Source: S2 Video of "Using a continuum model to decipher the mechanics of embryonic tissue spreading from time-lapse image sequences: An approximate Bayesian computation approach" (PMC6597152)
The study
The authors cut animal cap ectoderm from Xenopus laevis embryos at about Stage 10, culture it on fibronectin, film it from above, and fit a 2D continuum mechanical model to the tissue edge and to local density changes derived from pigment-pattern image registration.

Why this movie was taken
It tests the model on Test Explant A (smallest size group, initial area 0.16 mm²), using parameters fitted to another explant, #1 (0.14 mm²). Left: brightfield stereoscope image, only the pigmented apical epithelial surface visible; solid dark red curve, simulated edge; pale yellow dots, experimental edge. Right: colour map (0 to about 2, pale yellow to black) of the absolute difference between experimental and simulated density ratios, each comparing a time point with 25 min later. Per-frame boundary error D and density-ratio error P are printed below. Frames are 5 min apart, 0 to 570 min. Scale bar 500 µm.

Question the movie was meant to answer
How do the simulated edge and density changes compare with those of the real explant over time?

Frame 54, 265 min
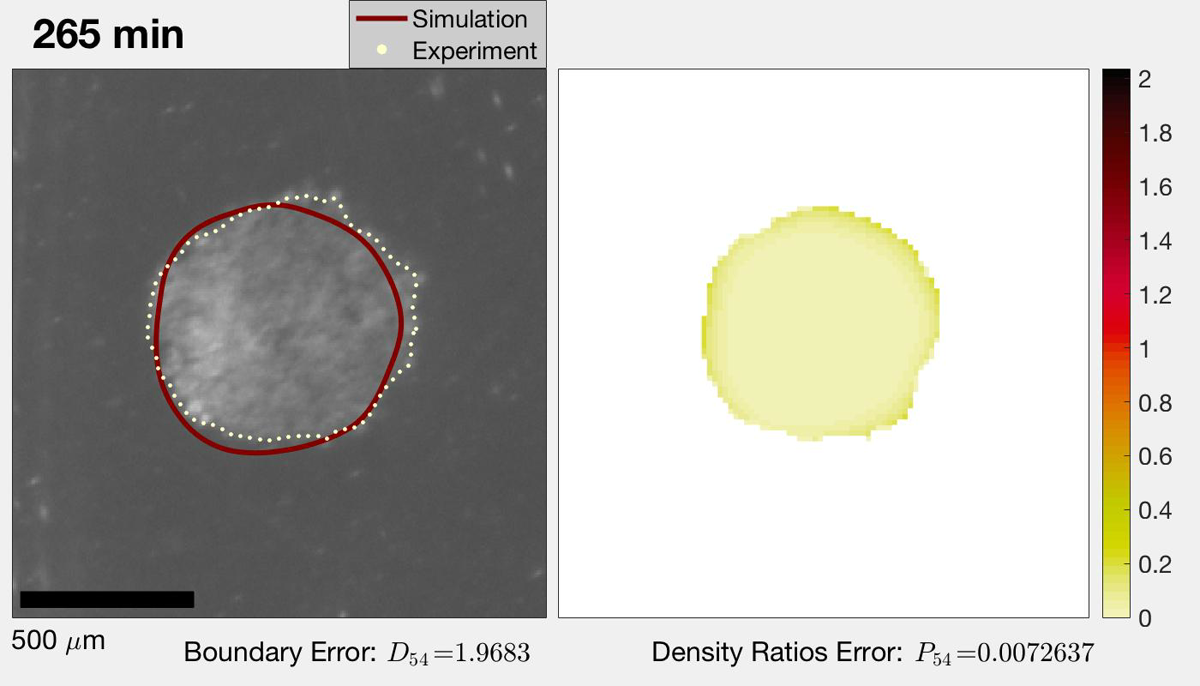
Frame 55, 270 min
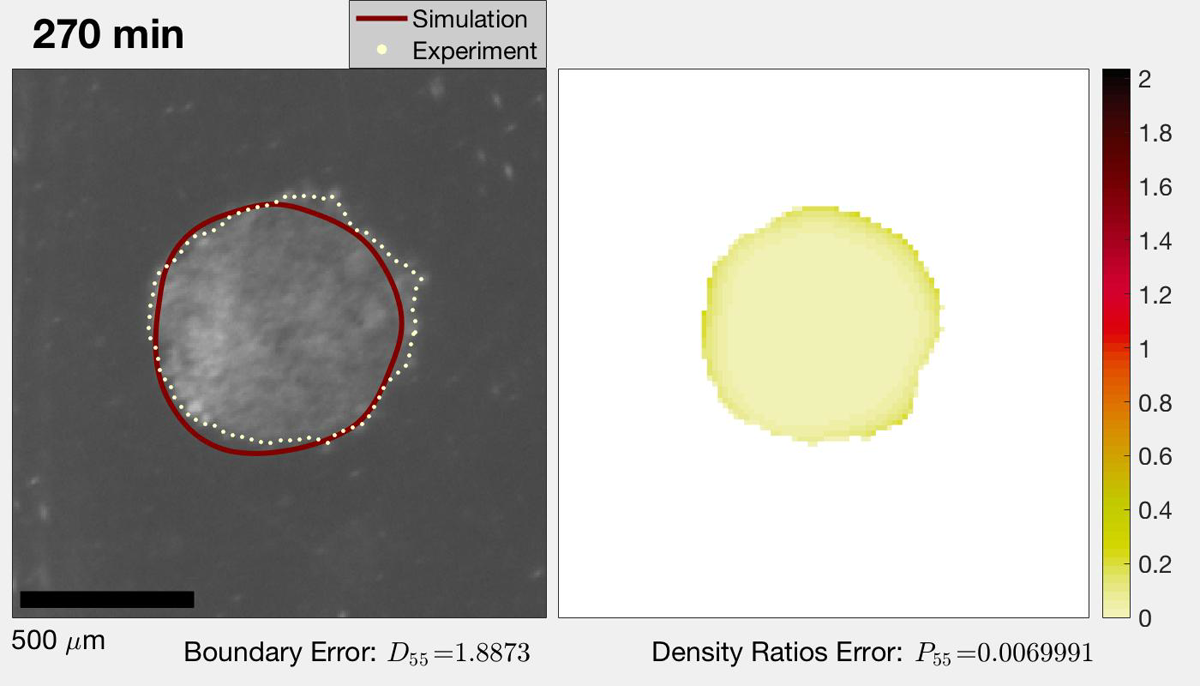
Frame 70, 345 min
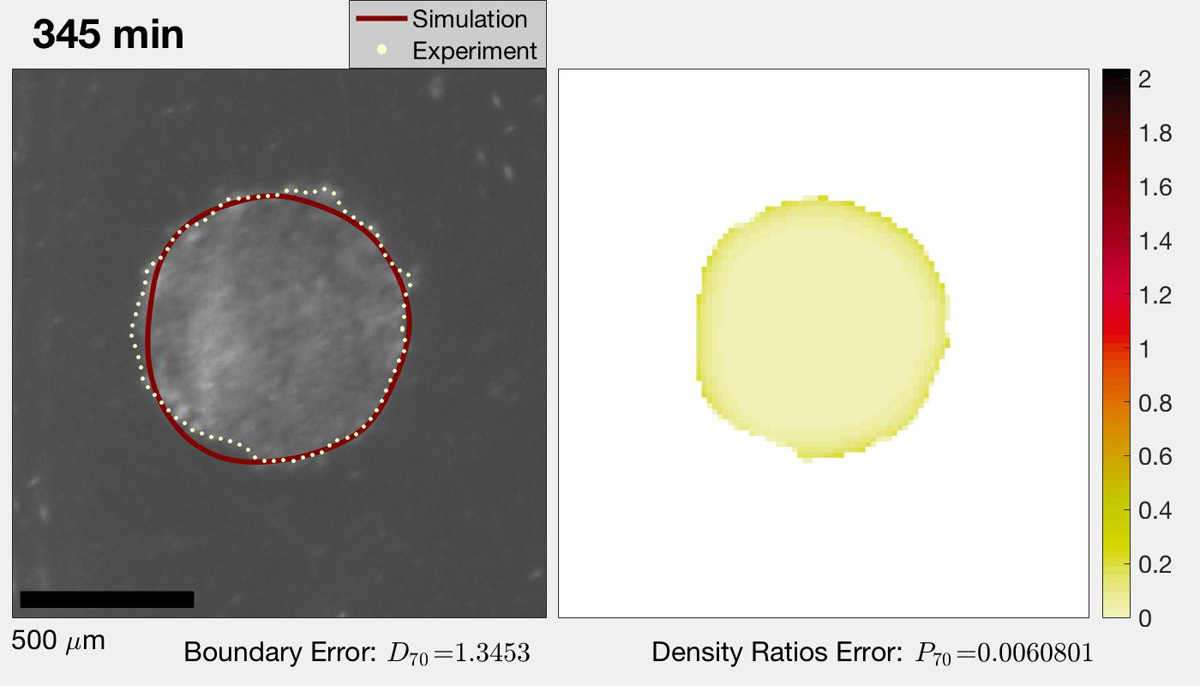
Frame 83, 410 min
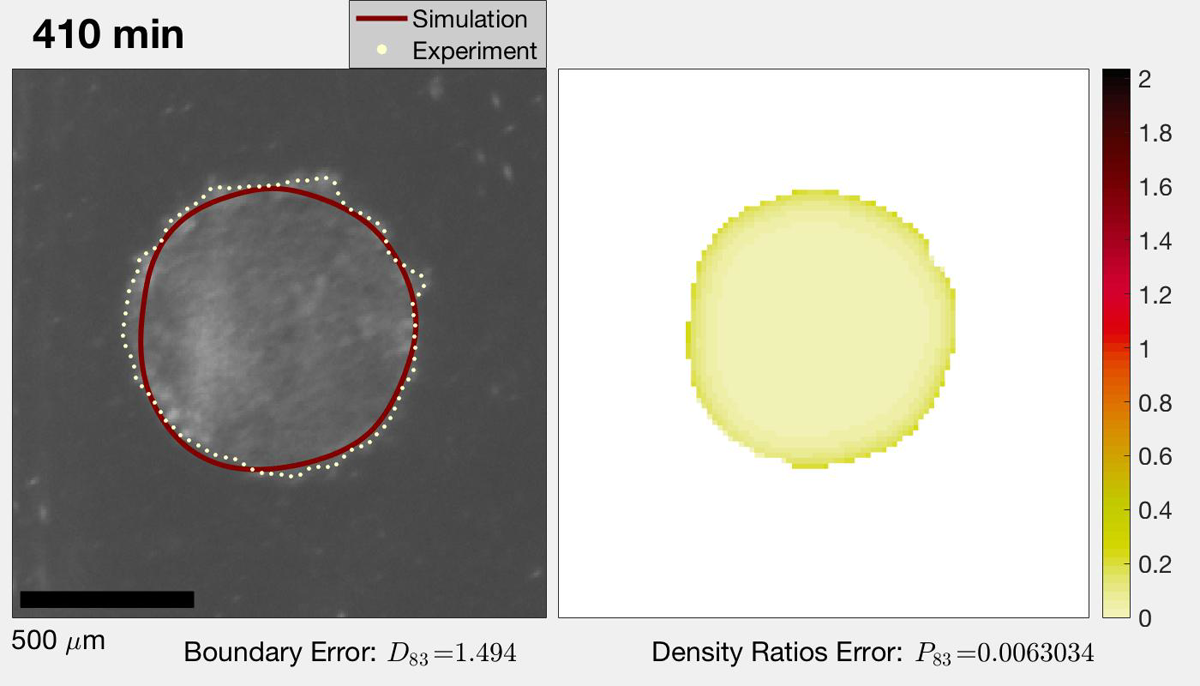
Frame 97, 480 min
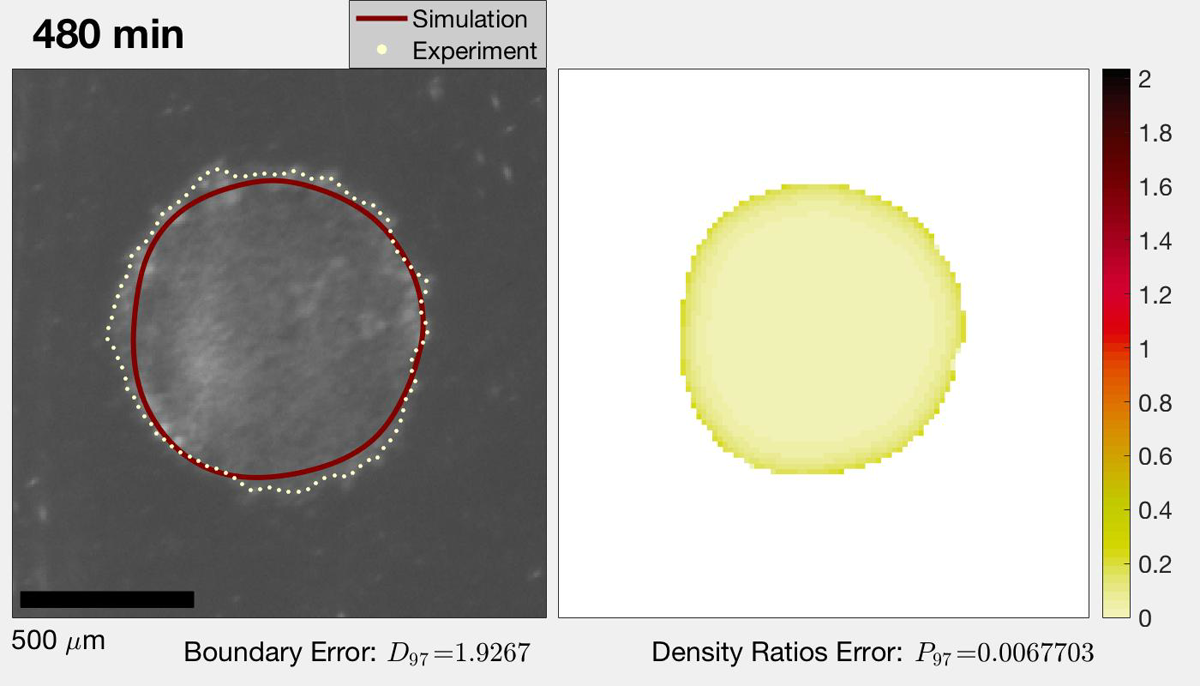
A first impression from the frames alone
Far-advanced lobes fail abruptly and locally, sometimes leaving a narrow anchored spike. Seen: the margin pulls back about 50, 35 and 40 µm, each within one 5-minute step, and the vacated ground darkens. At the second lobe a narrow spike persists near the former tip until about frame 95, while margin on either side slips and refills. That lobe became more pointed about 15-20 min before its first failure. Inference: tension is borne by a few strong contacts, and neighbouring weak contacts give way together, so the margin behaves as stick-slip. Active contraction could produce the same speed. A model with smooth, constant edge traction has no such events.

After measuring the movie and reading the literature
Spreading frog tissue's edge abruptly lets go locally
While one small piece of frog embryo skin spread over a protein-coated dish, parts of its edge pulled back 35-65 µm within a single 5-minute frame three times, once leaving a thin spike behind; why it let go was not tested.

What makes the edge let go could not be tested: the movie has no adhesion or myosin label and one frame per 5 minutes. What is seen is that the margin of this one animal cap explant pulls back abruptly in 3 of 3 named events. The largest, at frames 58-59, takes the right-hand lobe: up to about 65 µm over an arc of more than 500 µm, costing 5% of explant area. The lower flank of that lobe slips 35 µm at 93-94, and the upper right 47 µm at 103-104. Ordinary variation is 3.4 µm.

For the largest event the tissue really moves. Debris stays put and the lighting is steady, while pigment travels inward, 35 µm at 130 µm depth falling to about 5 µm at 330 µm. Nearer the edge the matching failed and even gave outward values, so recoil there is unmeasured. At the two smaller events deep pigment hardly moved, and my motion detector missed both; they rest on the bright rim itself. A thin process stays near the former tip after the first event only, and the gap refills. The pull-back stops after one step, which favours release and re-arrest over sustained contraction, but a short myosin pulse would look the same.

The first reader's account needs trimming. The lobe did not sharpen 15-20 minutes before failing; it sharpened until about 35 minutes before, then stalled, and the bump at frame 55 falls on a brightness step common to the session. Only 1 of 3 events is failure of an advanced lobe as a whole.

Recurrence is limited: clear in 1 and ambiguous in 1 of 5 movies (four other explants). The S1 explant jerks in one upper-right sector in 13 flagged steps, only 54-57 checked by eye. Explant B may show a slip; Explant #1 shows none, and Explant D's apparent ones are tracing errors. About half of S1's steps, and Explant B's, lie close to shared brightness steps, and the first event here follows one by four frames. A common disturbance remains a live trigger for that event, less so for the later two.

The paper does not report this. Fig 4A happens to show frame 58, just before the slip; the model assumes constant edge force; Methods mention discontinuous tissue position only in general. Intermittent release of a tensed edge is a familiar kind of behaviour. The modest novelty is its scale in embryonic ectoderm, in one explant and possibly a second; load-bearing by a few strong contacts is inference.

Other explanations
1. Active actomyosin pulse in sheet or deep cells: same speed (>= 13 µm/min) and same pigment pattern. Against: no further shortening afterwards, a residual thread. ~20%, not excluded.
2. Shared external disturbance in the multi-position session. For: all five recordings checked share brightness steps at 54->55 and 60->62; S1 moves at 54-57 and 61-63, Explant B's traced edge pulls in at 54->55, E1 follows within 4 frames; about 6 of S1's 13 sector steps (54-56, 61, 62, 81) lie within two frames of a shared step. Against: no light or stage change at E1 itself, E2 and E3 have no such step, the other 7 S1 steps do not coincide, Explants #1 and D show none. ~15% as trigger of E1, lower for E2/E3.
3. Focus, contrast or tracing artefact: very unlikely for E1 (pigment moves; raw rim moves). For E2/E3 it rests on the raw bright rim moving by eye, because deep pigment barely moves. <5%. Explant B may be tracing.
4. Local fibronectin defect (authors say scratches occur): could set where slips happen; untested, compatible with the best explanation.

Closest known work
Nearest paper opened: PMC6597152 (the source): same explants, a model with smooth constant edge force, no description of retractions. What is left as new is the description of abrupt local pull-backs (3 events in 1 explant) and local jerks in a second explant.
Not opened, known from abstracts in searches only: PMC6110746 (leader cells emerge where followers raise traction and stress, epithelial monolayer); PMC3086868 (keratocyte shape and protrusion/retraction variability depend on adhesion; single cells); PMC11360141 (agent model of Xenopus mesendoderm explants on fibronectin, leader-row traction); PMC4309897 (supracellular contractility over non-adherent gaps). Jerky release of cell edges, retraction fibres and tissue dewetting are established knowledge recalled from memory. Five searches found no paper on abrupt margin retraction of spreading animal caps; they cover titles and abstracts only, so this is weak evidence of absence.

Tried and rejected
Stage jolt, lamp change and focus as causes of E1. Apparent retractions at frames 18-25 and in Explant D (60->61 and others) are dot or tracing errors; at frame 61 of Explant D the dots leave tissue that does not move. Sharpening 15-20 min before failure rejected. S1 contour amplitudes discarded. Explant B 54->55 left ambiguous: traced edge moves, interior detector finds nothing there. Pigment detector as a general event finder: finds only E1 of three in the main movie, so its negatives elsewhere are weak.

